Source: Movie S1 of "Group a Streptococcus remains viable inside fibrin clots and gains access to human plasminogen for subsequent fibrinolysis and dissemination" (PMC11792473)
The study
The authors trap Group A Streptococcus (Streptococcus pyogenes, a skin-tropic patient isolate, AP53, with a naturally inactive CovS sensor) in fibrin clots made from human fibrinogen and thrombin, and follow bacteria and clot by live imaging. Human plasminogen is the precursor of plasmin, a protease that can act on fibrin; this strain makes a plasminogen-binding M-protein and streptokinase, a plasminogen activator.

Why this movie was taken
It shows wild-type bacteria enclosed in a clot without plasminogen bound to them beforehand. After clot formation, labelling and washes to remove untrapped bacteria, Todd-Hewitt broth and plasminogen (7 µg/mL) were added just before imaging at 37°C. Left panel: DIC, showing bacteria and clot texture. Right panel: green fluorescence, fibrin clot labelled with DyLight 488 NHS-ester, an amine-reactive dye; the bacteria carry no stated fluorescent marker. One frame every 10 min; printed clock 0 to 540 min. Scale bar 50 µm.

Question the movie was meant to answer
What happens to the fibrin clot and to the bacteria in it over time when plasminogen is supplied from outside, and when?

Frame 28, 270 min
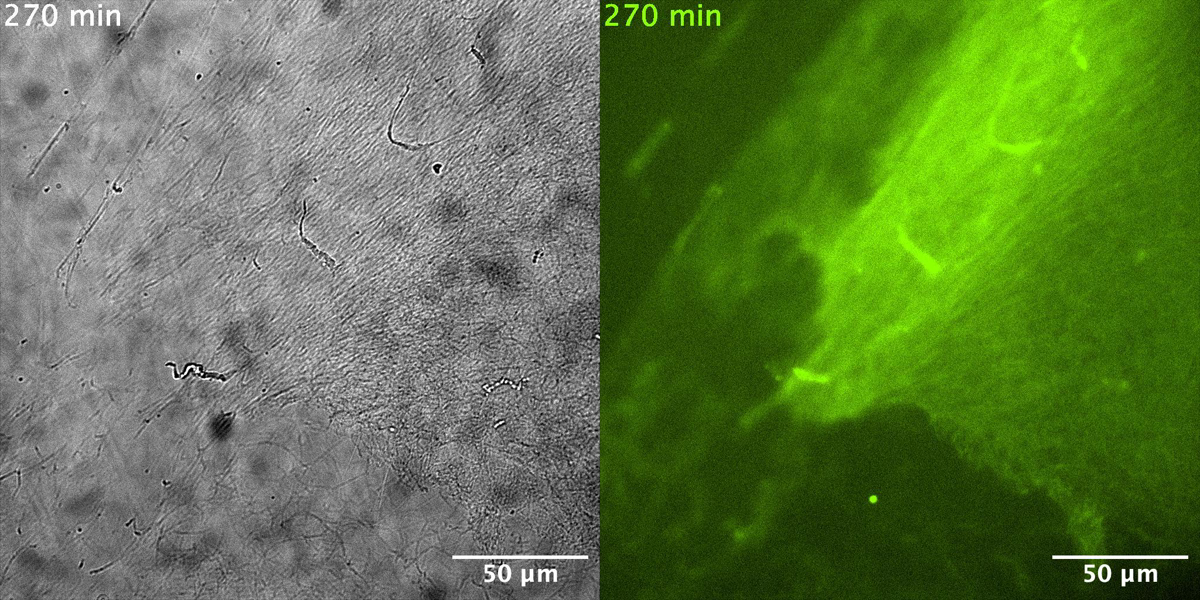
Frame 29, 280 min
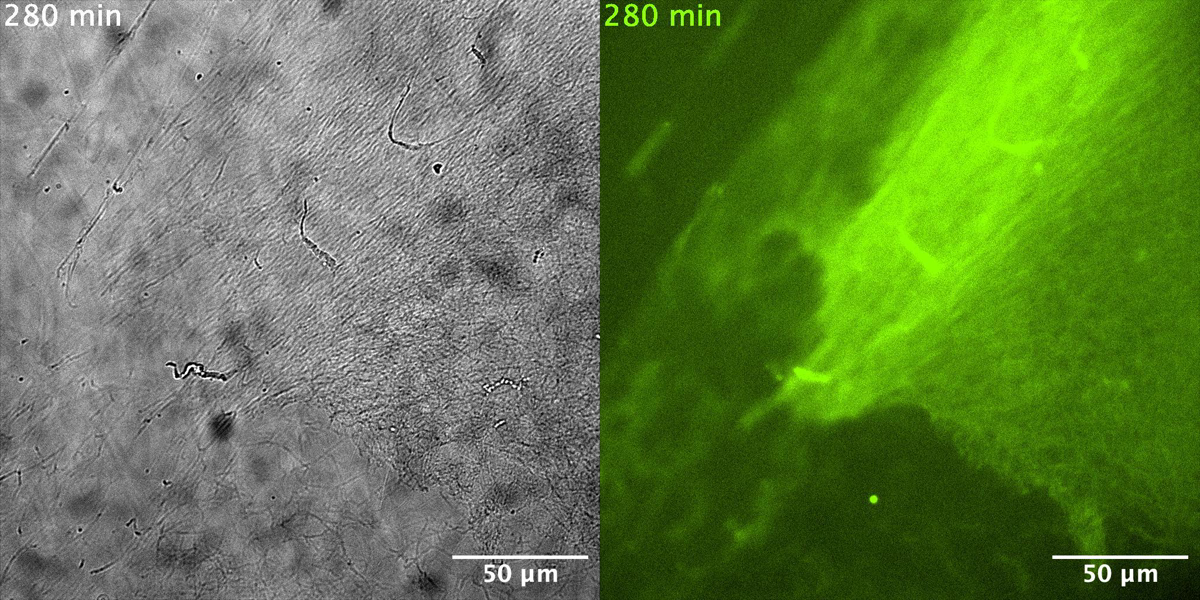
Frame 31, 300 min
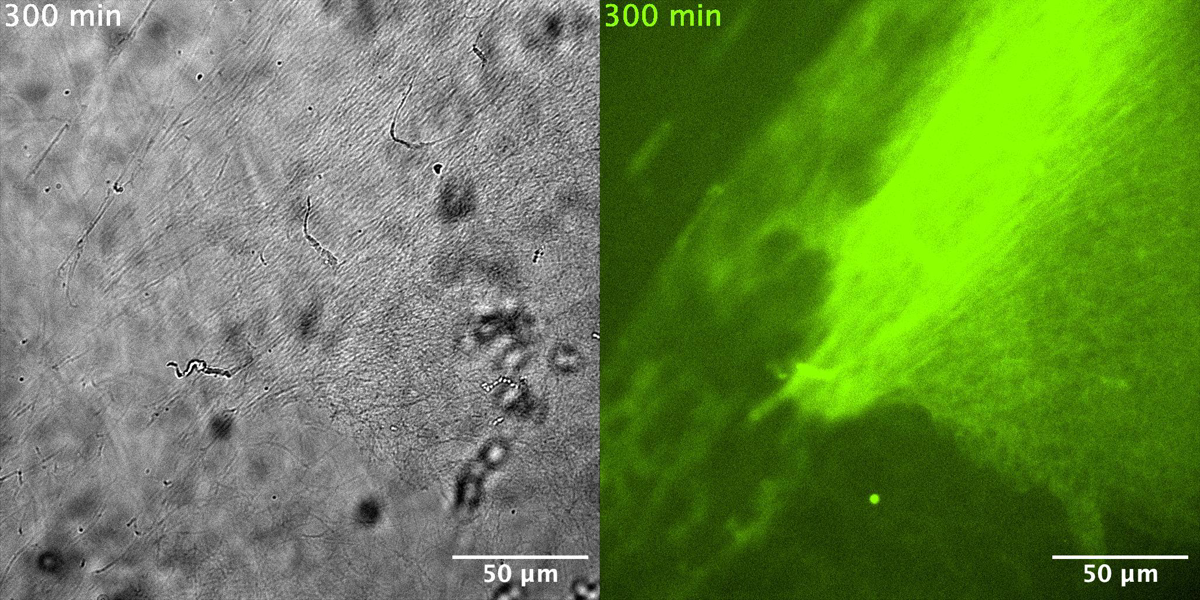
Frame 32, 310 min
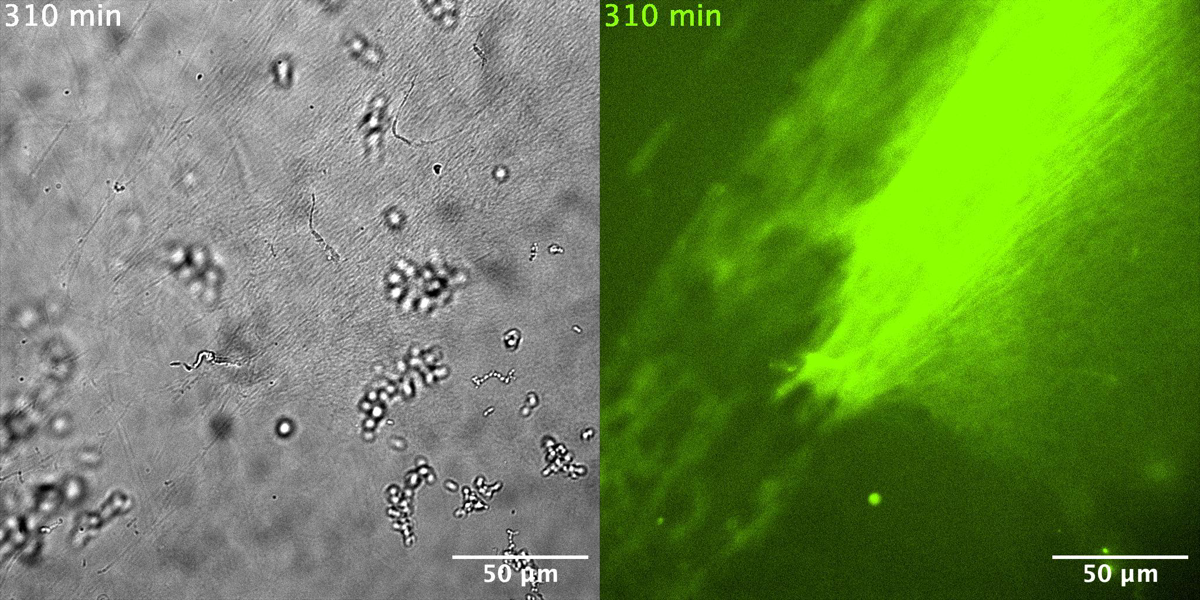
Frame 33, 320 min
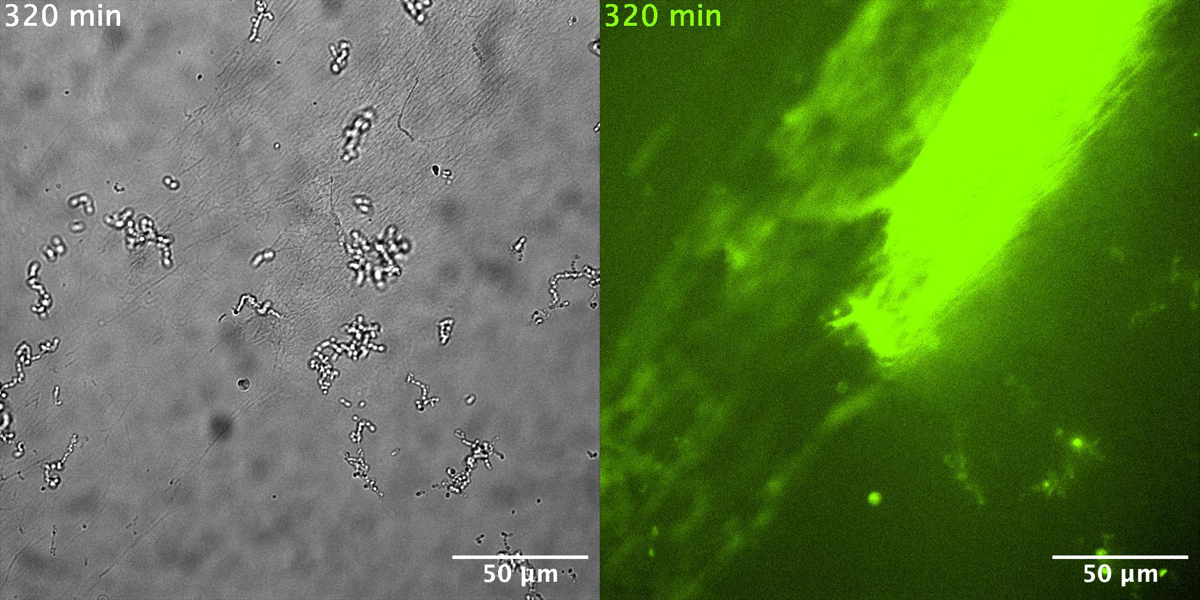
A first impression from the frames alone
Bacterial clusters arrive just before the imaged fibrin collapses, as if a bacteria-loaded lysis front came down through the clot. In the frames, the resident chains sit in fibrin for about five hours without opening it. Out-of-focus clusters first appear at 300 min, mainly in the granular region, and that region loses most of its fibres between 300 and 320 min. The notes read the clusters as passengers let down by a failing gel. The reverse order is also possible: bacteria above this plane, with better access to supplied plasminogen and broth, may have digested the clot downward and carried cell-bound plasmin into the plane. The five-hour delay would then be partly front travel time rather than slow enzyme build-up in this plane. The order (clusters first, then local loss, in the same region) is seen; the direction of cause is inferred.

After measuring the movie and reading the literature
Out-of-focus bacteria appear before imaged fibrin dissolves
In one movie of a fibrin clot holding streptococci, blurred bodies appeared and the fibrin glow brightened before the focused fibrin dissolved, and bacterial clusters came into focus as it vanished within about 20-30 minutes, but fibrin disappeared just as early where no cluster had arrived.

First, what went against the idea or could not be tested. A bacteria-loaded front should clear fibrin first beside the bacteria. It did not: green loss at 300-310 min was 18% under clusters and 17-18% elsewhere, and tiles no cluster visited lost texture no later (135 tiles, 312.6 min, against 200 visited, 314.6; strong criterion, 296 of 352 tiles never visited). Height, clot thickness and travel direction were not recorded, so a front coming down through the clot is untested.

The order the reader saw is real, in one movie and one field. Clusters pass from blur to focus between 300 and 330 min and then lie still. Where a cluster appeared strongly, it preceded fibre loss in 48 of 56 tiles. After static background was removed, dark out-of-focus bodies number 0-1 per frame up to 230 min, 5-9 at 240-280, 14 at 290 and 21 at 300. Eleven of 12 objects marked at 310 min show an earlier change at their place, five at 240-250 min. The early part is modest, static smudges also gain contrast, and some bodies fade again, so I do not claim they are the same clusters. Green signal rises from 106 at 240 min to 142 at 300 before net loss. Granular fibre texture falls from 0.94 of its earlier value at 290 min to 0.20 at 320, and 4 of 4 resident chains lose their places by 320.

I favour a clot weakened through a large volume, settling or retracting into the plane with bacteria as passengers, then failing abruptly. A plasmin front without causal bacteria remains open: the lower right goes first, and arrival and loss share a weak regional order (rho 0.27). A focal change may contribute, since a fluorescent dot blurs from 260 min, although objects at different focus in one frame argue against a single shift.

With plasminogen bound beforehand (S2) green also rises before it falls, though the display is heavily clipped, and bacteria move first but sideways. Without plasminogen (S5) nothing arrives. The streptokinase mutant files start too late.

The paper attributes the delay to plasminogen diffusion and says it cannot separate central from exterior bacteria; Fig 1 shows green only, Fig 3 CFU only. Lysis fronts and abrupt late failure are known without bacteria, and rapid clot loss with this strain was shown before. What remains is a caution: in this movie, change outside the imaged plane preceded loss within it, so a single-plane delay may not mark when lysis began.

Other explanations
(1) Top-down lysis front, with bacteria helping to drive it (about 0.2). For: bodies precede loss (11 of 12 objects; 48 of 56 tiles); lower right first; regional correlation; broth and plasminogen are added over the clot. Against: no local acceleration beside clusters, 296 of 352 tiles lost texture with no strong cluster.
(2) Top-down plasmin front without causal bacteria (about 0.13). Same support, and consistent with no local coupling; against it, near-synchronous loss over a roughly 200 µm field, unless the front is nearly parallel to the plane. Not separable without z.
(3) Lateral tearing and retraction sweeping clusters in (about 0.12). For: fibrin narrows to the upper right, S2 retracts laterally. Against: clusters pass from blur to focus.
(4) Focus change or display effect as the main cause (about 0.1). For: dot blur from 260 min, clipping, static smudges gaining contrast. Against: objects at different focus in one frame, permanent fibre loss.
Enzyme build-up in this plane alone does not account for bodies out of plane changing first.

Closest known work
Nearest opened: PMC11792473 (source): same movie, delay attributed to plasminogen access. Left as new: only the order, out-of-plane bodies and brightening before in-plane loss, in this one movie.
PMC8230121 (opened in passages, same laboratory): AP53 and plasminogen added over a labelled clot; clot-in-wound model dissolves from 1.5 h over 20 min. Same strain, dye and interval, abrupt failure; bacteria start outside; no front or descent in passages read.
PMC5501595 (opened in passages): lysis fronts in plasma, about 44 µm/min with streptokinase; no bacteria.
PMC10830469 (opened in passages): external lysis cited as a narrow front; rapid pore expansion near 50% degradation in internal lysis; no bacteria.
PMC5038080 (opened in passages): streptococci escape clots by activating plasminogen; no vertical front in passages read.
Abstract only: PMC5547096, lysis front model; PMC6120194 and PMC12660259, GAS and fibrinolysis.

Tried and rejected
Local digestion by clusters: no excess loss. Movement a full hour ahead as a strong claim: narrowed, because static smudges gain contrast and the uncorrected index was as high at 50-80 min; the corrected signal is modest at 240-270 and strong from 280. Tracing clusters back: early bodies fade and return, identity not shown. Lateral drift: at most about 0.5 px per frame. Pure focus shift: not sufficient, dot blur real. First dot fit failed and was redone. Strong-criterion shift null uninformative. Cluster-size segmentation failed, so growth out of plane is untested. S2 frames 1-4 are near-black before a jump at 40 min and were not used. S3/S4 start at 420 min. S7 has another geometry.

